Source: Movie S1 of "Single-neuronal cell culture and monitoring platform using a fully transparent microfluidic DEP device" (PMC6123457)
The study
The authors build a transparent microfluidic chip with ring-shaped electrodes for handling single neurons by dielectrophoresis (DEP), the force that a non-uniform electric field exerts on a polarizable particle. The chip sits inside an incubator microscope.

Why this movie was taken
It is the test of cell handling on the chip. Dissociated, unlabelled cortical neurons from embryonic day 18 rats are pumped in culture medium (2.5 µL/min) through a channel over indium-tin-oxide electrodes on glass. It is transmitted-light imaging through the electrodes with a CCD camera; the yellow tint is not explained and reports no marker. The device has eight ring electrodes, seen in the last frame as two rows of four, each independently switchable (8 Vpp, 10 MHz) and surrounded by a reference electrode. Ring inner diameter is 40 µm, ring width 20 µm, gap 20 µm. The medium may also carry non-cellular particles. The movie opens with a title card, "Attractive DEP force". Frame interval, playback speed and the timing of electrode switching are not stated; no scale bar is visible in the frames checked.

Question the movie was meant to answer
How do neurons carried by the flow move near the ring electrodes, and does switching the electrodes change that motion?

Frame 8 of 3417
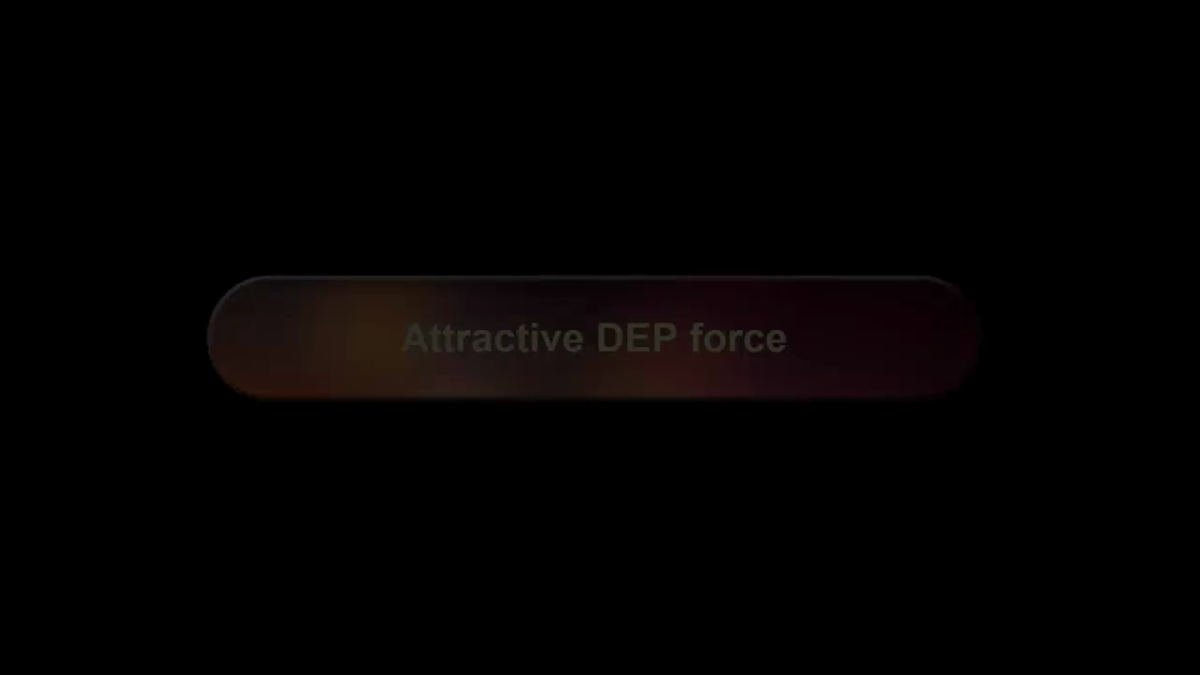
The system is a suspension of single cortical neurons from embryonic day 18 rats, carried by pumped medium over ring electrodes. Dissociation usually shears off most neurites, so each neuron probably travels as a rounded soma: a conductive cytoplasm inside a thin insulating membrane. With the electrodes off, drag from the flow should carry it along while gravity draws it toward the floor, where flow is slower.

An energized ring polarizes the cell, and the uneven field then pulls on that induced dipole. At 10 MHz the membrane no longer fully screens the interior, so the force depends largely on how cytoplasm and medium compare in conductivity and permittivity. A more polarizable cell moves toward strong field near electrode edges; a less polarizable one moves toward weak field, which could include a ring's centre. The neuron is passive here: crawling and neurite growth are far slower than flow. The experiment asks whether switching the rings can overcome drag and redirect or hold cells.

No neuron or electrode is in view yet. The title "Attractive DEP force" states what the authors intend to show, but does not settle which force direction acts. Cell condition, flow and electrode state therefore remain unknown, and motion before switching will be the needed baseline.

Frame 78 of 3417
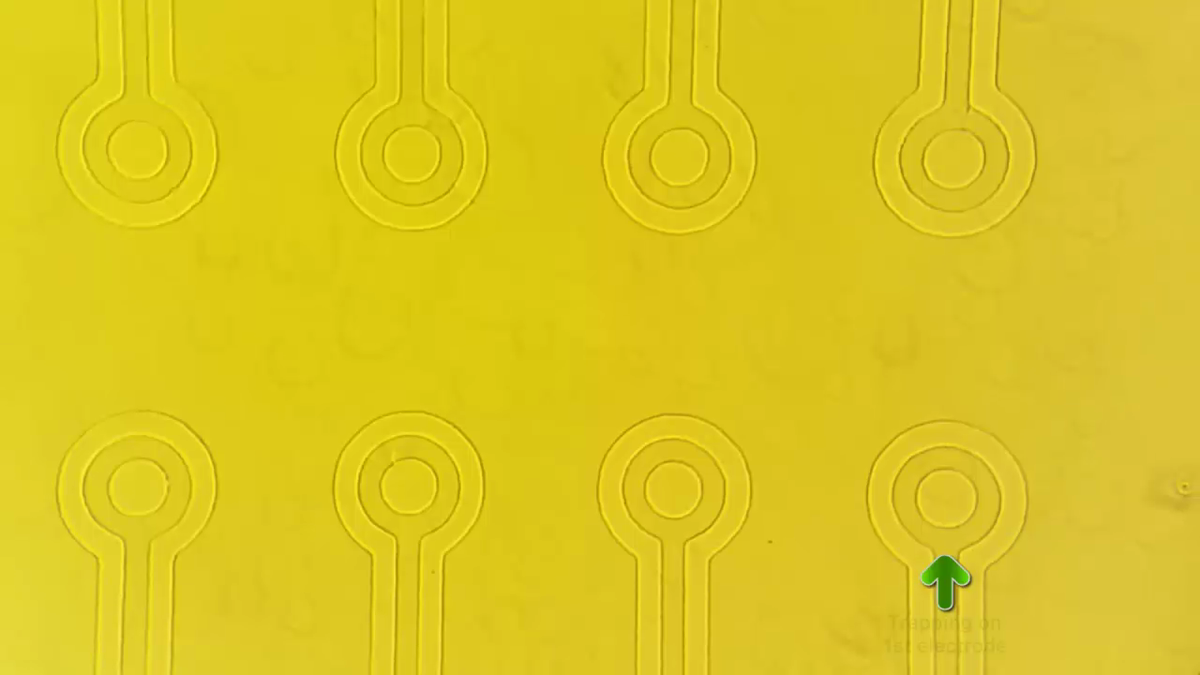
A candidate neuron has come into view at the edge of the field, roughly level with the ring marked for "Trapping on 1st electrode". It is a small, round, refractile body beside a darker smudge. Scaled against the 40 µm ring opening, the round part is about 8–10 µm across, which fits a dissociated embryonic cortical soma without obvious neurites, although debris or a small clump is possible.

The candidate lies roughly 100 µm outside the marked ring's gap. Dielectrophoretic force falls steeply with distance from the electrode edges, so even if that ring is on, drag from the medium probably dominates here. The field should matter only if the flow brings the cell close to the ring and low in the channel.

No cell sits in any ring, so each opening starts empty. This single view of the chip cannot show whether the candidate is moving or stuck, and the caption states intended trapping, not a capture already made.

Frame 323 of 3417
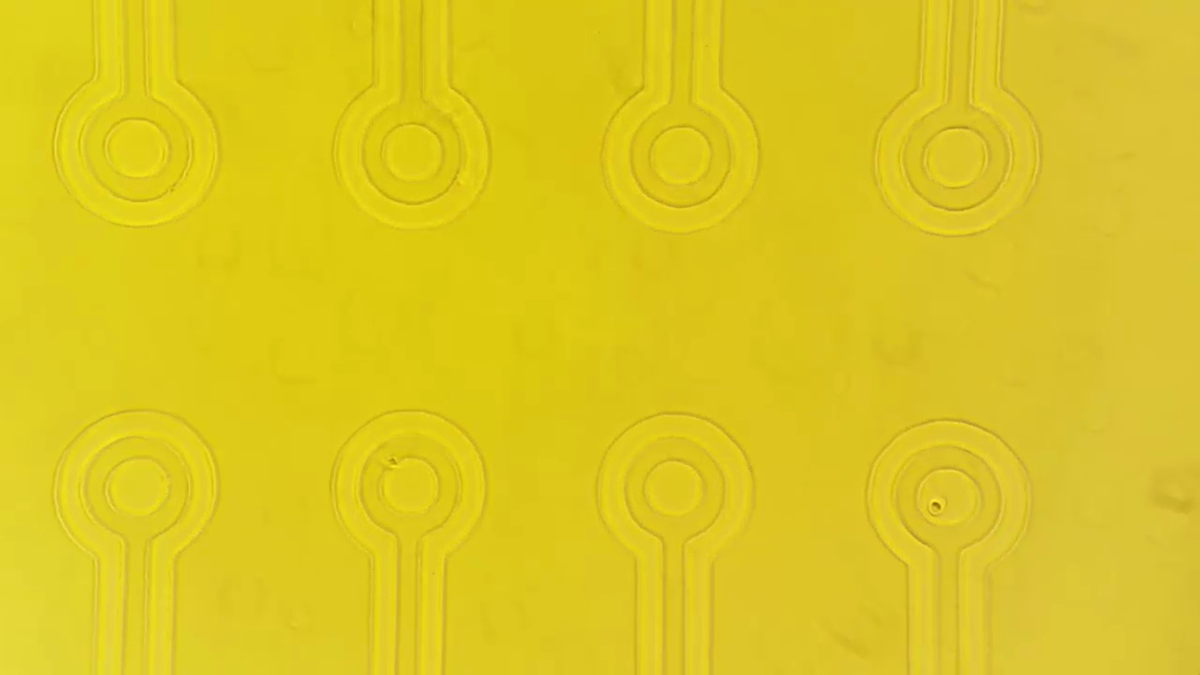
The candidate neuron is swept into the marked ring and stops there. The flow carries it in from outside the field, over the gap and the ring, into the opening. It moves roughly 150 µm at a fairly steady pace, then only about 10 µm more before it stops and stays put. The smudge beside it earlier never moves, so it is a separate object.

Some force is now balancing drag, since the flow that brought the cell in is presumably still running. The soma rests inside the opening, roughly halfway from the centre to the downstream inner edge. This fits a weak-field pocket (negative DEP), with drag pushing the cell off centre. A cell pulled toward strong field would more likely settle at the electrode edge, so "attractive" may mean attraction to the ring's interior. That remains an inference, because cell height and electrode state are not visible.

Sticking to the floor or a stopped flow could also hold it; release on switching off would separate these. Its darker outline now is probably a focus shift.

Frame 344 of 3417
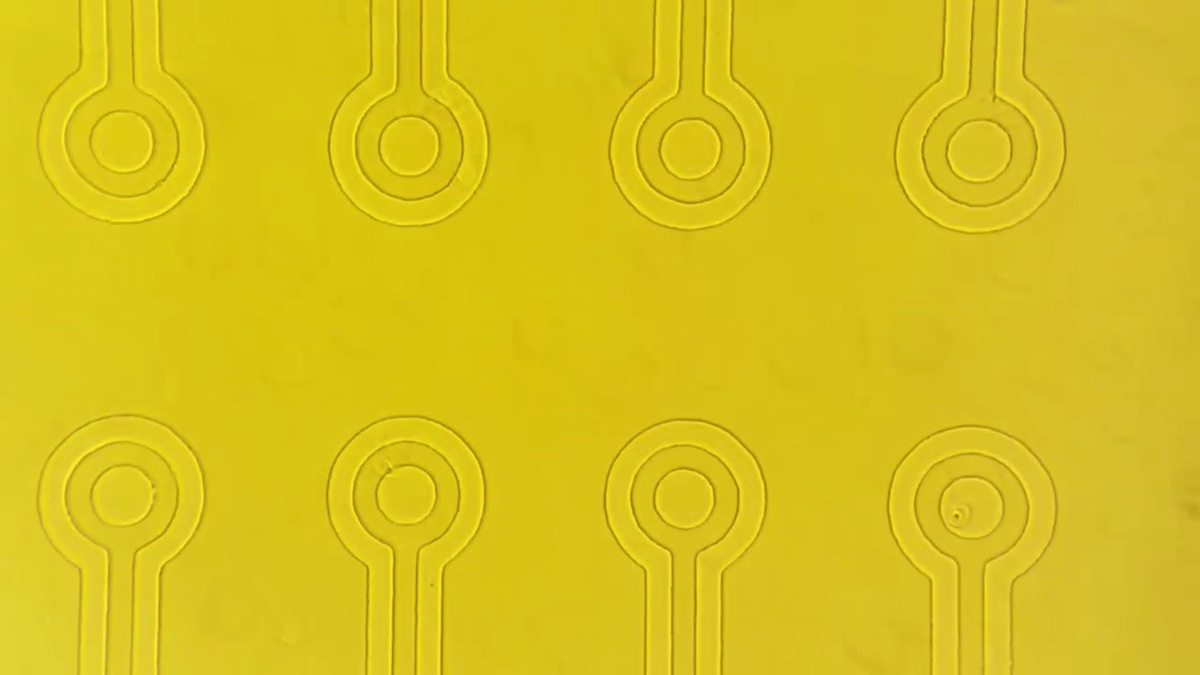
The neuron stays held inside the ring's opening. Its offset from the centre, toward the downstream side, differs by only about 3 µm, which the simultaneous change of focus could account for, so whatever balances drag is steady. No other cell arrives, and nothing clearly drifting past confirms that the medium is still flowing.

The useful clue here is height. As focus shifts, the electrode edges sharpen while the soma fades into faint rings, so the soma's previously sharp plane was not that of the electrodes. This supports the earlier reading that its changing outline is optical rather than a change in the cell.

A neuron levitated by negative DEP would sit above the electrodes, but the centre of a 10 µm soma resting on the floor is also about 5 µm above them. The stationary particle near the neighbouring ring blurs in the same way, so defocus alone does not show levitation. Field trapping, adhesion and stopped flow all remain possible.

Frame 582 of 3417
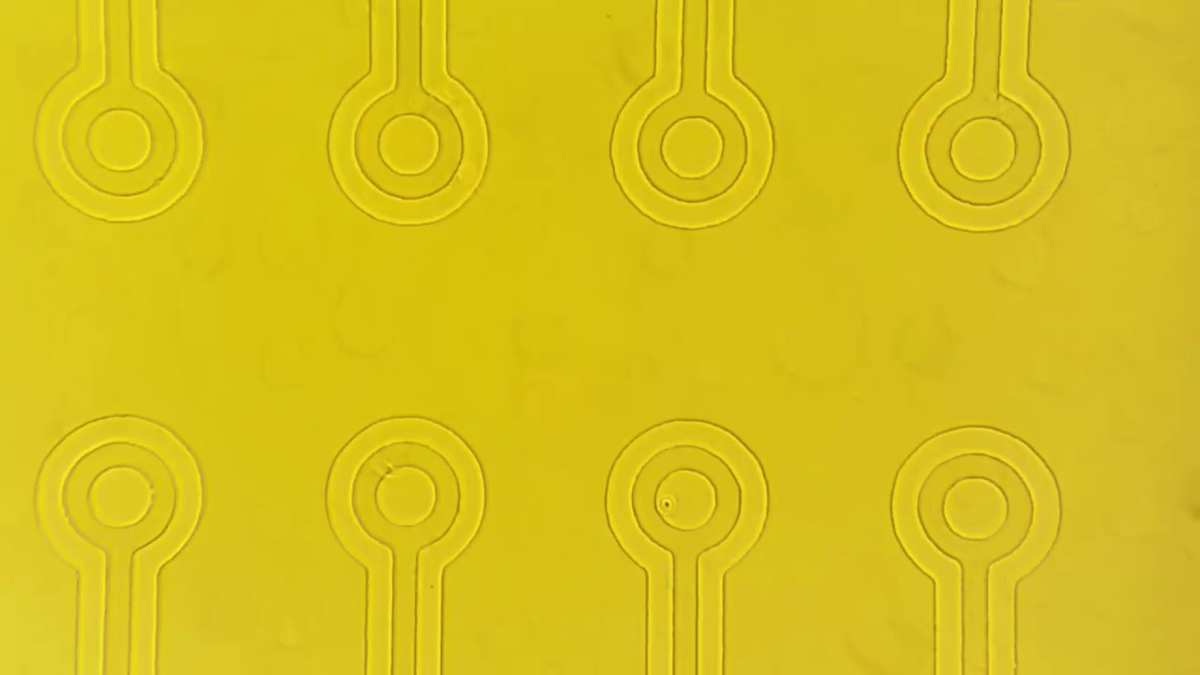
The neuron is released from the first ring, carried on by the medium, and caught again in the next ring downstream. A small particle sweeps between the electrode rows while the cell is still held, so the medium was flowing and stopped flow can be ruled out. Release follows the "Releasing" caption, and permanent adhesion is now unlikely too; a switchable field is the best explanation, although the switch itself is unseen.

The soma creeps only a micrometre or two, then clears about 20 µm in six frames and settles into a drift of about 2 µm per frame. That is less than half the particle's speed, probably because it travels lower, in slower fluid. It slows slightly over the second ring's upstream electrode, then bursts into the opening at about 3 µm per frame before braking to a stop about 13 µm downstream of centre. The "Trapping" caption appears just as it crosses.

A burst through the inner edge followed by braking fits an inward push into a weak-field pocket (negative DEP); a cell attracted to that edge should be held back once past it. Late switching would explain why the upstream rim barely slows it. The soma stays round, without visible damage; viability is untested.

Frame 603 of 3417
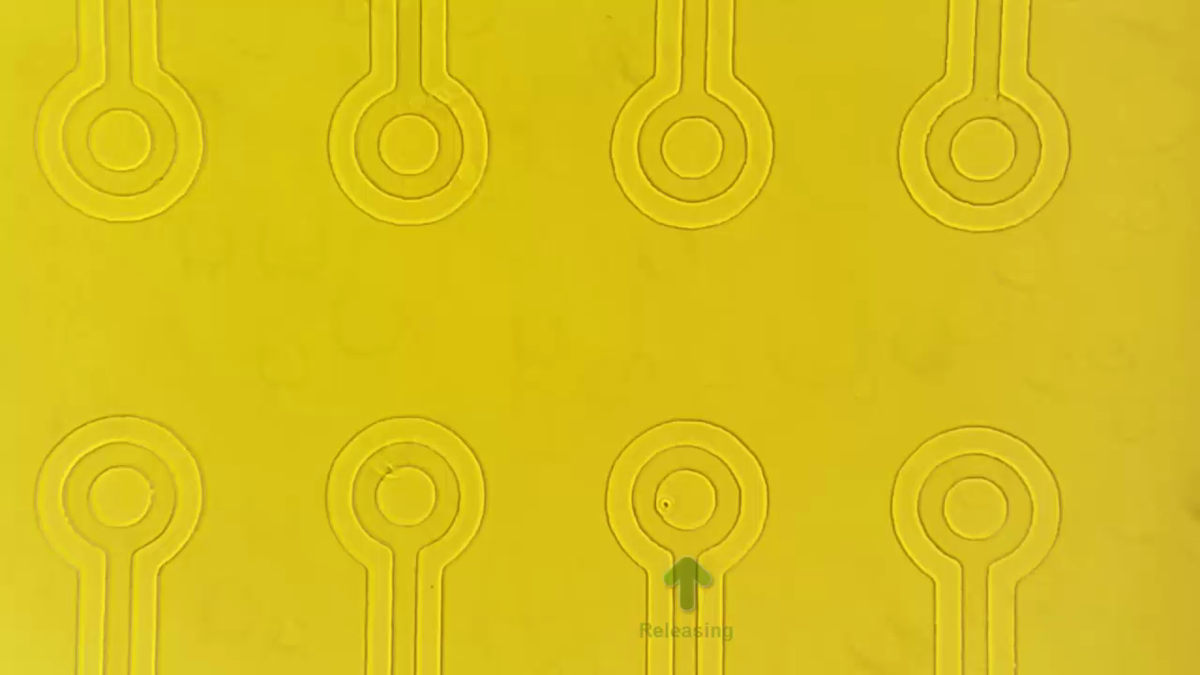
The neuron is still inside the second ring, and a force continues to offset most of the drag. The soma may creep about 2 µm farther downstream over these 21 frames, roughly 0.1 µm per frame against about 2 µm per frame when it drifted freely. That is barely above the variation seen while the first ring held it, so it could be late settling or the first slip of a release.

The "Releasing" caption has begun to appear, but the cell has not left. In the first ring too, the soma crept before drifting away, so a hesitant start here would not be surprising.

The soma's centre now lies about 16 µm from the ring's centre, so its downstream margin reaches the inner electrode edge. This weakens the weak-field reading: drag pushing the cell against a field barrier still fits, but so does attraction to the strong field at that edge. Brief adhesion also remains possible until it moves off.

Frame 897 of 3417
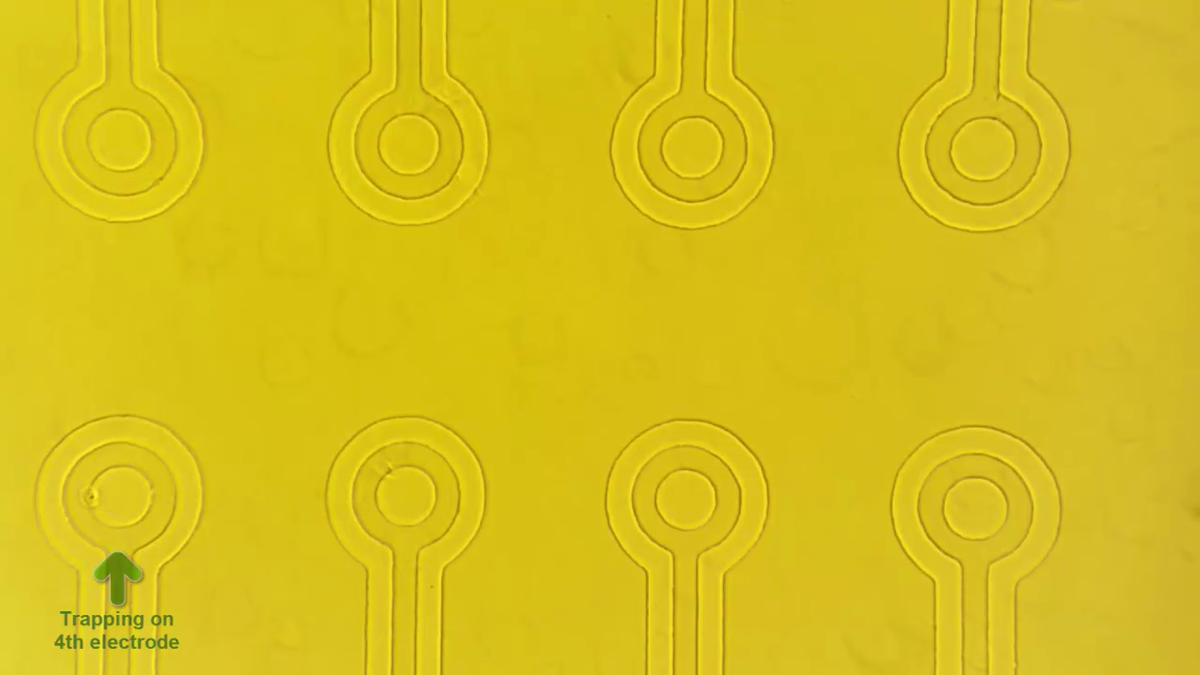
The neuron has been let go by the second ring, caught and released by the third, and is now stopped in the fourth. The late creep in the second ring was therefore probably the start of release, and leaving three rings in turn makes adhesion an unlikely cause of the stops.

Between rings the soma drifts at about 1.5–2 µm per frame. It enters the third opening at nearly 4, about twice its drift, then brakes and stays about 15 µm downstream of centre for some 50 frames. At the fourth ring it first stalls over the upstream electrode for roughly a dozen frames, then snaps inward, covering about 25 µm in six frames before stopping. A local force therefore both resists and drives the cell; drag alone would do neither.

The inward surges favour a push away from the electrode into a weak-field pocket (negative DEP), and the stall could be a smaller pocket above the electrode, or the moment before switching. The soma's centre now lies about 20 µm downstream of the ring's centre, essentially on the inner electrode edge, so attraction to strong field there (positive DEP) is not excluded. The soma remains compact and rounded, without obvious damage.

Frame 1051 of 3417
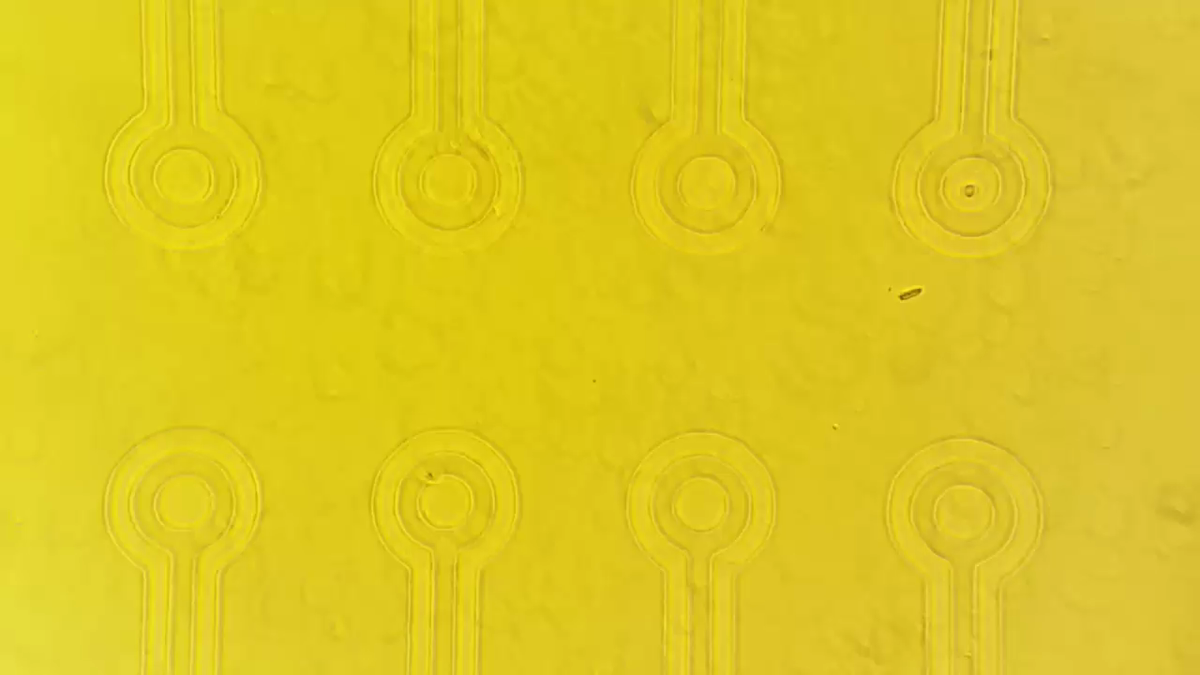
The neuron in the fourth ring holds its place near the inner edge, confirming the stop. The recording then cuts to a new trial, so its release is not shown.

A second candidate neuron, round and about 9 µm wide, overtakes an 18–20 µm rod-shaped particle, probably debris, and the two part abruptly at the first ring of the other row. The soma speeds up across the electrode and shifts about 20 µm across the stream, to within 3 µm of the ring's midline. The rod, just outside the gap, is thrown back about 20 µm against the flow in six frames and ends nearly 50 µm farther to the side; a caption calls it a "Repelled particle".

Drag cannot drive the rod upstream, so the ring was very probably switched on within a dozen frames of this parting. The rod's retreat fits negative DEP. The opposite paths need not mean opposite polarizability: with strong field in the gap, negative DEP would push the cell inward and the rod outward, although their near-contact may have contributed. The soma is still creeping through the ring's centre at about 0.3 µm per frame, so its final balance with drag is not yet reached. The rod then speeds up from roughly 1 to 4 µm per frame, perhaps lifted into faster fluid.

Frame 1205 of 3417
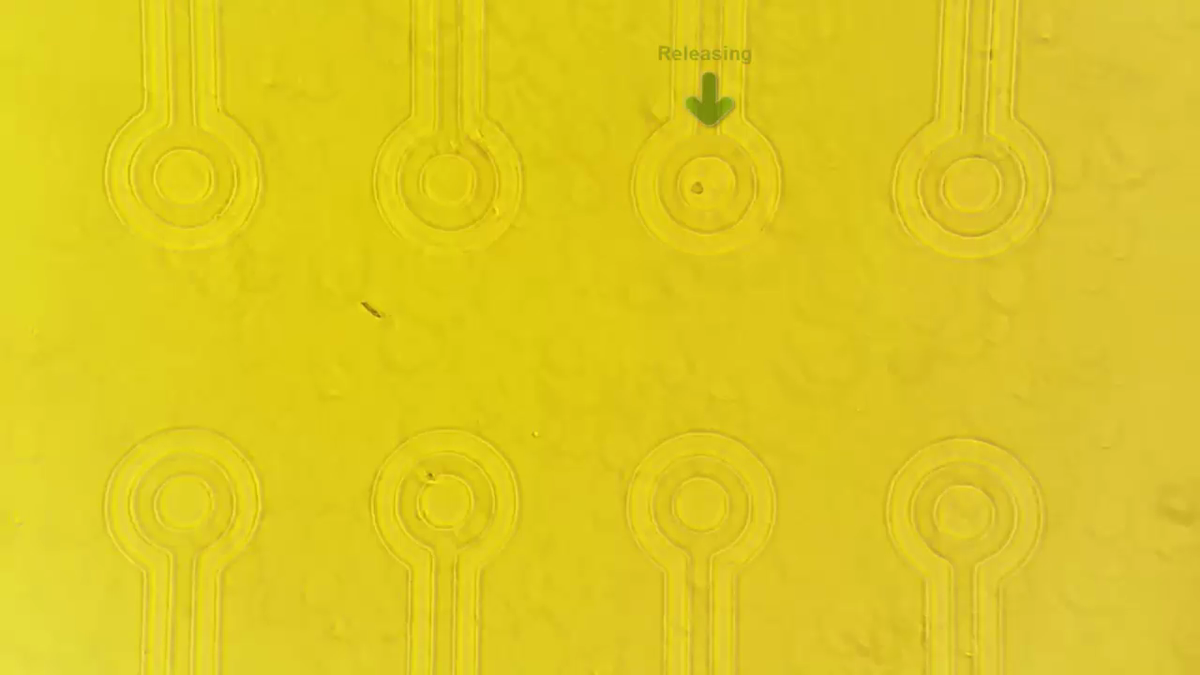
The second candidate neuron has repeated the cycle of release, drift and recapture, and a force now holds it in the next ring downstream. In the first ring it crept to about 8 µm downstream of centre, then crossed the inner edge and electrode without stalling, as expected once the field is off. Its drift then reached about 3 µm per frame, and it passed the gap of the next ring without visible braking. From the upstream electrode it then shot about 30 µm inward in six frames, roughly twice its drift, and stopped about 7 µm downstream of centre.

The rod and a small particle slow to about 1 µm per frame but keep moving while the soma barely shifts, so weaker flow alone cannot explain the stop. The soma's margin remains clear of the inner electrode edge, and the surge carried it off that edge, which both favour a weak-field pocket (negative DEP) balanced against drag. No braking at the gap followed by a sudden inward pull suggests that the field came on with the cell already over the electrode, though the switch is unseen.

The rod's tumbling fits shear near the floor; its slowing could reflect sinking, but the particle's similar slowing makes reduced flow likely too. "Releasing" is displayed, but the neuron has not yet left.

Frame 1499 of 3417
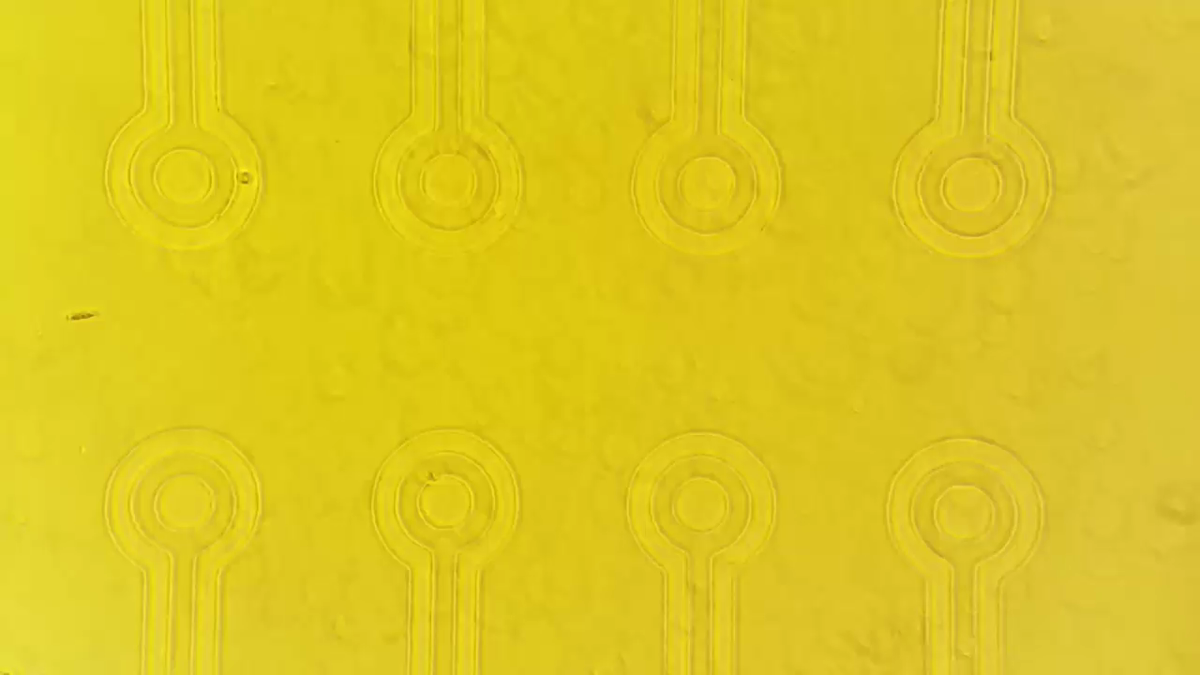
The second candidate neuron leaves the ring that held it, is caught in the third ring of its row, escapes again and is now arriving at the fourth. It drifts between rings at about 2 µm per frame, passes the third ring's gap without slowing, and enters the opening faster, at about 3.5 µm per frame. It then brakes within about 20 frames and is held steadily about 12–13 µm downstream of centre for some 50 frames.

As "Releasing" is displayed, the soma starts to creep at only about 0.3 µm per frame, over the inner edge and onto the electrode, and needs about 75 frames before it breaks into free drift. A small particle keeps travelling downstream throughout, and even gains speed, so neither the hold nor the slow exit comes from stopped flow. Contact with the floor, or a force that had not fully gone, could slow the exit. The steady hold inside the opening, clear of the edge, favours a weak-field pocket (negative DEP).

The rod stops tumbling and comes to rest over 100 µm from the nearest ring's centre while the soma still drifts. It has probably stuck to the floor, so a stop alone does not prove trapping; the neuron's repeated release does more to argue for a switchable field.

